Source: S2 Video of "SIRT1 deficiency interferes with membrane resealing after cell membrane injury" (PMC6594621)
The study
The authors examine muscle-specific SIRT1 knockout mice and, in cultured mouse C2C12 muscle cells, injure the plasma membrane with a laser and test whether inhibiting or knocking down SIRT1 affects resealing.

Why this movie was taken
It is the drug-treated half of a pair; S1 Video shows control cells given PBS. These C2C12 myoblasts were treated with 10 mM nicotinamide (NAM), a SIRT1 inhibitor. Green is FM1-43, a membrane-impermeable fluorescent dye in the medium, used to monitor dye entry into cells after injury. A 1 x 1 µm area was irradiated with a 405 nm laser, five times over about 20 s, after about 20 s of pre-injury imaging; imaging then continued for about 4 min. Single panel, confocal, 100x objective, a frame about every 5 s; printed clock 0:00:00 to 0:04:44. The white arrow probably marks the laser site (the paper does not explain it). The scale bar is unlabelled; the matching figure panel uses 20 µm.

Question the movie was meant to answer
In a NAM-treated cell, does FM1-43 signal change after laser injury, and if so where, when and for how long?

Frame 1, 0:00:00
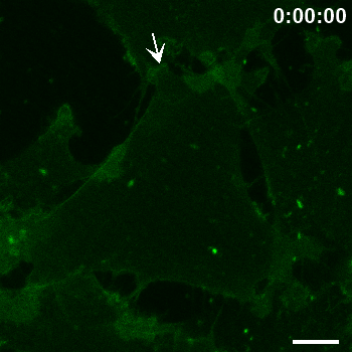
These C2C12 myoblasts are still intact, and their plasma membranes keep FM1-43 out of the cytoplasm. The dye fluoresces weakly in water and strongly once it enters lipid. It sits in the outer leaflet and cannot cross an unbroken bilayer, but a tear would let it reach the abundant internal membranes and light them up. The large, spread central cell fits this sealed state: its interior is dim and even, while its edges, thin processes and overlaps with neighbours are faintly outlined, probably because more membrane lies in the optical section there. The scattered bright puncta are probably endosomes that took up dye with internalised membrane, though dye aggregates could look similar.

In other muscle studies, calcium entering through a tear recruits dysferlin, annexins, MG53 and vesicles, which patch the hole within tens of seconds to a minute or so. Dye entry then stops and the signal plateaus. This experiment asks whether that resealing still works when nicotinamide inhibits SIRT1; at 10 mM it can also affect other sirtuins and PARPs, so this movie alone cannot assign an effect to SIRT1.

The arrow points to the narrow upper end of the central cell, probably the future wound. No local dye accumulation marks it yet, so this is the baseline for judging later entry.

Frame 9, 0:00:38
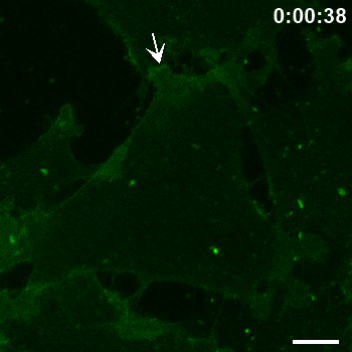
The central cell's membrane has probably been breached at its upper end, and FM1-43 is starting to reach membranes inside. Signal is steady through 20 s, then a patch just behind the arrow dims by about a fifth at 25 s while the distant cytoplasm holds steady. This probably marks the first laser pulses bleaching dye there, and it fits the expected irradiation period of roughly 20-40 s. The patch recovers by 34 s and exceeds its starting level by 38 s. The rise is strongest beneath the arrow and along the adjoining upper margin and fades toward the cell body, which supports local entry. The distant cytoplasm remains dim and neighbouring cells show no comparable rise, arguing against a general increase in staining.

Dye entering through a small tear would bind nearby ER and vesicle membranes as it diffuses, probably slowing its spread and producing this broad gradient. Local membrane folding or thickening of the edge could add signal, so not all of it need be dye inside the cell.

With laser pulses probably still being delivered, this early rise shows injury but cannot yet reveal whether resealing is impaired.

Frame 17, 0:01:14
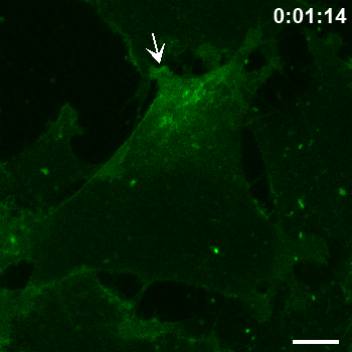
The wounded myoblast is still taking up FM1-43, so its membrane has probably not resealed about 35 s after the laser should have stopped. The signal near the wound keeps climbing at 43-44 s and rises fastest around 49-54 s, when the cytoplasm behind the wound brightens sharply and elongated internal structures light up. The stain then strengthens and spreads to about mid-cell. Staining this deep makes edge folding an inadequate explanation and supports real entry.

The tip beneath the arrow is the brightest place at first, but from about 0:54 the strongest signal lies several micrometres inside the margin, as expected if dye collects where internal membrane is dense. The streaks and clustered patches could be ER, mitochondria (the dye is cationic) or vesicles; their shape alone cannot decide. The margin beside the tip has also begun to draw in slightly.

Simple redistribution of dye already inside should dim the region near the wound, yet that region brightens too, favouring continued influx. Slow transfer of trapped dye into lipid could add to the rise. Neighbours stay near baseline, so the breach is confined to this cell. Only a plateau, compared with the PBS control, would show how repair is faring.

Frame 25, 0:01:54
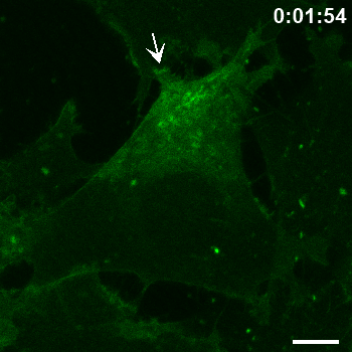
The NAM-treated myoblast is still accumulating FM1-43 more than a minute after the laser should have stopped, so its wound has probably not sealed effectively. Stain deepens and spreads through the cytoplasm, and more internal patches light up between and beyond the first ones. The cytoplasm behind the wound brightens too, so simple redistribution explains this poorly. On the wound side of the cell, the gain by 1:39-1:54 is about half as fast as at 0:49-1:14, but signal summed over the whole cell still rises at about three-quarters of that early rate. Filling of nearby membrane sites therefore explains the local slowing better than sealing does, and there is no plateau.

Toward mid-cell, the stain ends at a smooth arc around a darker, rounded region. This is probably the nucleus, where membrane is concentrated in the envelope and the interior offers FM1-43 little lipid, although the region's lower limit is unclear.

The tip beneath the arrow thins and dims, and the adjoining margin keeps drawing in, leaving fine spikes. Calcium-driven actomyosin contraction could cause this, though a small focus change could contribute. Neighbours still take up no comparable dye.

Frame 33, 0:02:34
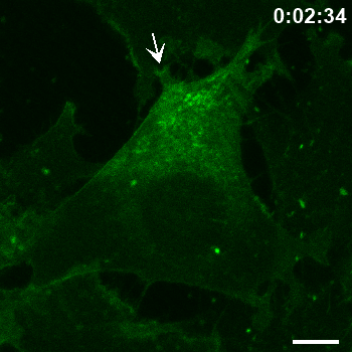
The NAM-treated myoblast is still gaining FM1-43 nearly two minutes after the laser should have stopped, and the whole-cell gain has slowed only modestly, to about 70% of its rate just after injury. The brightest patches behind the wound rise little, which suggests that membrane sites there are filling. The largest gain is now farther along, in the cytoplasm just before the dark mid-cell region, and stain advances gradually along both flanks of that region. Because the wound side still gains while the far side also gains, continued entry remains likely. Dye already inside could still be moving into lipid after sealing, but such binding would be expected to fade sooner.

Faint staining now borders the dark region on its sides and makes its lower limit easier to see, an oval that strengthens the nucleus interpretation. Dye is probably passing around it through membrane-rich cytoplasm.

The wound tip stays thin, with spiky strands along the adjoining margin, consistent with mild retraction. Beside the tip, what is probably a neighbour's thin lamella widens into the space along the wounded cell's side. Neighbours still show no comparable uptake.

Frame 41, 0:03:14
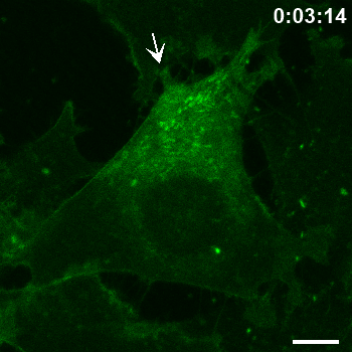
The NAM-treated myoblast is still steadily gaining FM1-43 about two and a half minutes after the laser should have stopped, at roughly 60% of its whole-cell rate just after injury. The cytoplasm between wound and nucleus brightens, more small patches stand out there, and staining extends farther down both flanks of the dark oval and faintly along its lower-left border. With its outline now visible almost all round, the oval is very probably the nucleus. Its interior brightens much less than the cytoplasm around it, as expected where there is little membrane, and some of that rise is probably light from stained membrane above and below.

The cytoplasm beyond the nucleus stays much dimmer, so the wound-to-far-side gradient persists. Membranes near the wound probably capture dye and slow its advance.

The wound side gains while the front advances, which favours a continuing leak over redistribution alone. Continued binding of trapped dye, or a slight focus shift sharpening the patches, could contribute. No plateau has appeared. The wound margin draws in a little farther, and the lamella beside its tip now has a ragged, spiky edge. Neighbours remain near baseline.

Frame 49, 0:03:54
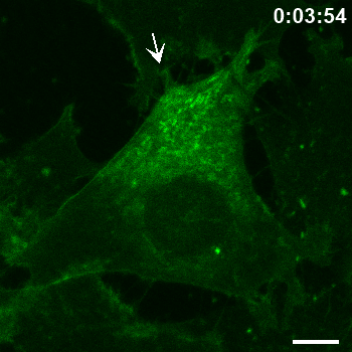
The NAM-treated myoblast is still accumulating FM1-43 more than three minutes after the laser should have stopped. Its whole-cell signal climbs almost as fast as in the previous 40 s, with no plateau. Stain fills in the cytoplasm right up to the nucleus and strengthens along its flanks, while the brightest patches near the wound change little. Many short, worm-like elements now stand out, which fits mitochondria or ER pieces better than round vesicles, though no marker identifies them.

The nucleus is now outlined nearly all round, and a thin line along its lower-left border is probably dye in the nuclear envelope or the ER next to it. The cytoplasm just beneath the nucleus brightens clearly, but the cell's far corner barely does, so the gradient from the wound persists.

Fine detail also changes in neighbouring cells with little overall brightening, so a small focus drift probably explains some of the sharpening. It cannot readily explain a steady gain confined to this cell. That gain fits a continuing leak, although binding of dye already inside could also produce some of it, so late sealing cannot be excluded.

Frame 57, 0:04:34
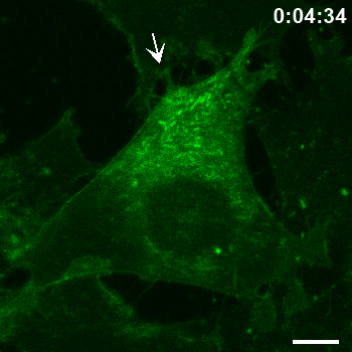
The NAM-treated myoblast is still taking up FM1-43 almost four minutes after the laser should have stopped, its whole-cell signal rising at about half the rate seen just after injury, so no plateau is reached. The gain is spread from the cytoplasm behind the wound to the far side of the nucleus. Stain thickens along the lower-left nuclear border, and patches strengthen beneath the nucleus, where dye that passed around it is probably binding ER or other perinuclear membrane. The worm-like elements nearest the wound brighten by only a few percent. With the rest of the cell still gaining, those membranes are probably close to saturation.

The dark gap beside the wound tip, partly covered at the previous time point, is clear again and crossed by thin strands. A flap at the lower margin, where this cell meets a neighbour, has brightened. Both could reflect edge remodelling or a shifting overlap between cells, but fine detail also shifts in neighbours, so focus drift may contribute.

The uptake, confined to this cell, fits prolonged leakage after poor resealing, although late sealing with continued dye binding remains possible. Linking it to NAM requires the PBS control, and linking it to SIRT1 requires the knockdown.

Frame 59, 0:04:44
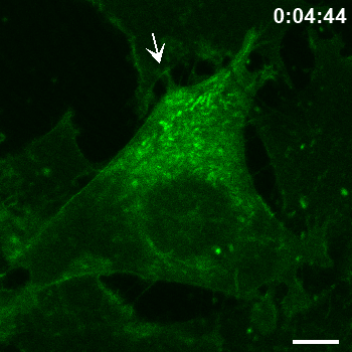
The injured, NAM-treated myoblast is still gaining FM1-43 in these last ten seconds, at a whole-cell rate no lower than in the preceding 40 s, although so short a step is barely visible by eye. The wound-to-far-side gradient remains, and the nucleus still stands out as a dark oval. The line along its lower-left border looks slightly more continuous, but fine detail also shifts in neighbours, so a small focus change could explain this. The worm-like elements are slightly rearranged, which could be organelle movement or the same focus change.

Over the whole movie, dye entry becomes visible near the wound at about 34 s, rises fastest around 49-54 s, and then slows gradually, while the whole cell keeps gaining at about half its early rate to the last frame. The absence of a plateau fits delayed or failed resealing; in other myoblasts, a plateau is read as repair and unabated increase as failure (PMC7432481). Slow binding of trapped dye could still account for part of the late gain. The cell keeps its overall shape and shows no obvious collapse, so the leak has not visibly destroyed it within this time.

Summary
An intact myoblast membrane excludes FM1-43; a tear lets the dye reach internal membranes, where it fluoresces strongly until the hole closes. This NAM-treated cell stays dim through 20 s. At 25 s a patch behind the arrow dims briefly, probably bleached by the laser. Dye signal rises near the laser site at 34-38 s, keeps climbing, and by 49 s the cytoplasm behind the wound brightens sharply. By 1:14 stain reaches toward mid-cell. Near the wound the gain then slows gradually, but the whole cell keeps gaining: at about 70% of its early rate by 2:34 and about half to the end. Stain passes around the dark, probable nucleus by 2:34, lies along most of its border by 3:54, and strengthens beneath it by 4:34. Capture by membranes near the wound probably slows the spread, keeping a gradient to the end. The thin tip dims as it retreats, but the cytoplasm just behind the margin never does, which favours prolonged leakage through a poorly resealed wound. Slow binding of trapped dye could explain part of the late gain. The wounded margin draws in, yet the cell stays spread, and neighbours show no comparable uptake.

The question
Yes: FM1-43 signal rises after injury, strongly only in the wounded cell. It starts near the arrow by 34 s, rises fastest around 49-54 s, is strong between wound and mid-cell by 1:14-1:54, then extends around the nucleus through 2:34-4:34. It is still rising at 4:44, with mean signal over the cell about 2.7 times its starting value. The movie answers where and when clearly, but how long only as a minimum of about four minutes, because recording ends without a plateau. In the paired PBS movie the same brief dimming marks the laser, but dye signal then stays mostly near the wound, nearly levels off after about 1:34-1:54, and the cell's mean signal ends less than a tenth above its start. That contrast fits poorer resealing with NAM. It compares one cell with one cell, whose wounds may have differed in size, so it cannot establish the effect, and attribution to SIRT1 needs the knockdown.

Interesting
1. The cell builds no lasting dye-rich cap at the wound. The tip beneath the arrow brightens until about 1:14, then thins and fades, while the strongest stain lies several micrometres inside; the PBS cell keeps a bright margin at its wound. Vesicles may not have gathered into a stable patch, or the patch may lie outside this optical section. Low confidence. Image tagged dysferlin or annexin in z-stacks, with and without NAM.

2. Worm-like elements behind the wound stain early and stay brightest. They could be mitochondria drawing in cationic dye, or ER. In the paper's high-power NAM movie, dye-lit elements look rounder, some in chains, so swollen mitochondria or vesicles are also possible. Moderate confidence that they are organelles, low on which. Co-image mitochondrial and ER markers, and depolarise mitochondria before wounding.

3. The wounded margin draws inward from about 0:49 to the end, by roughly a third of the scale bar, leaving thin strands, while what is probably a neighbour's lamella spreads beside the tip from about 1:54. Calcium entry could drive actomyosin contraction and leave retraction fibres. Good confidence in the retraction, since neighbours do not shift in that direction; low in the cause. Image LifeAct and a calcium reporter, and wound cells in calcium-free medium or with a photostable blebbistatin derivative, because light below 500 nm, including the wounding laser, converts ordinary blebbistatin to toxic products (PMC4886532).

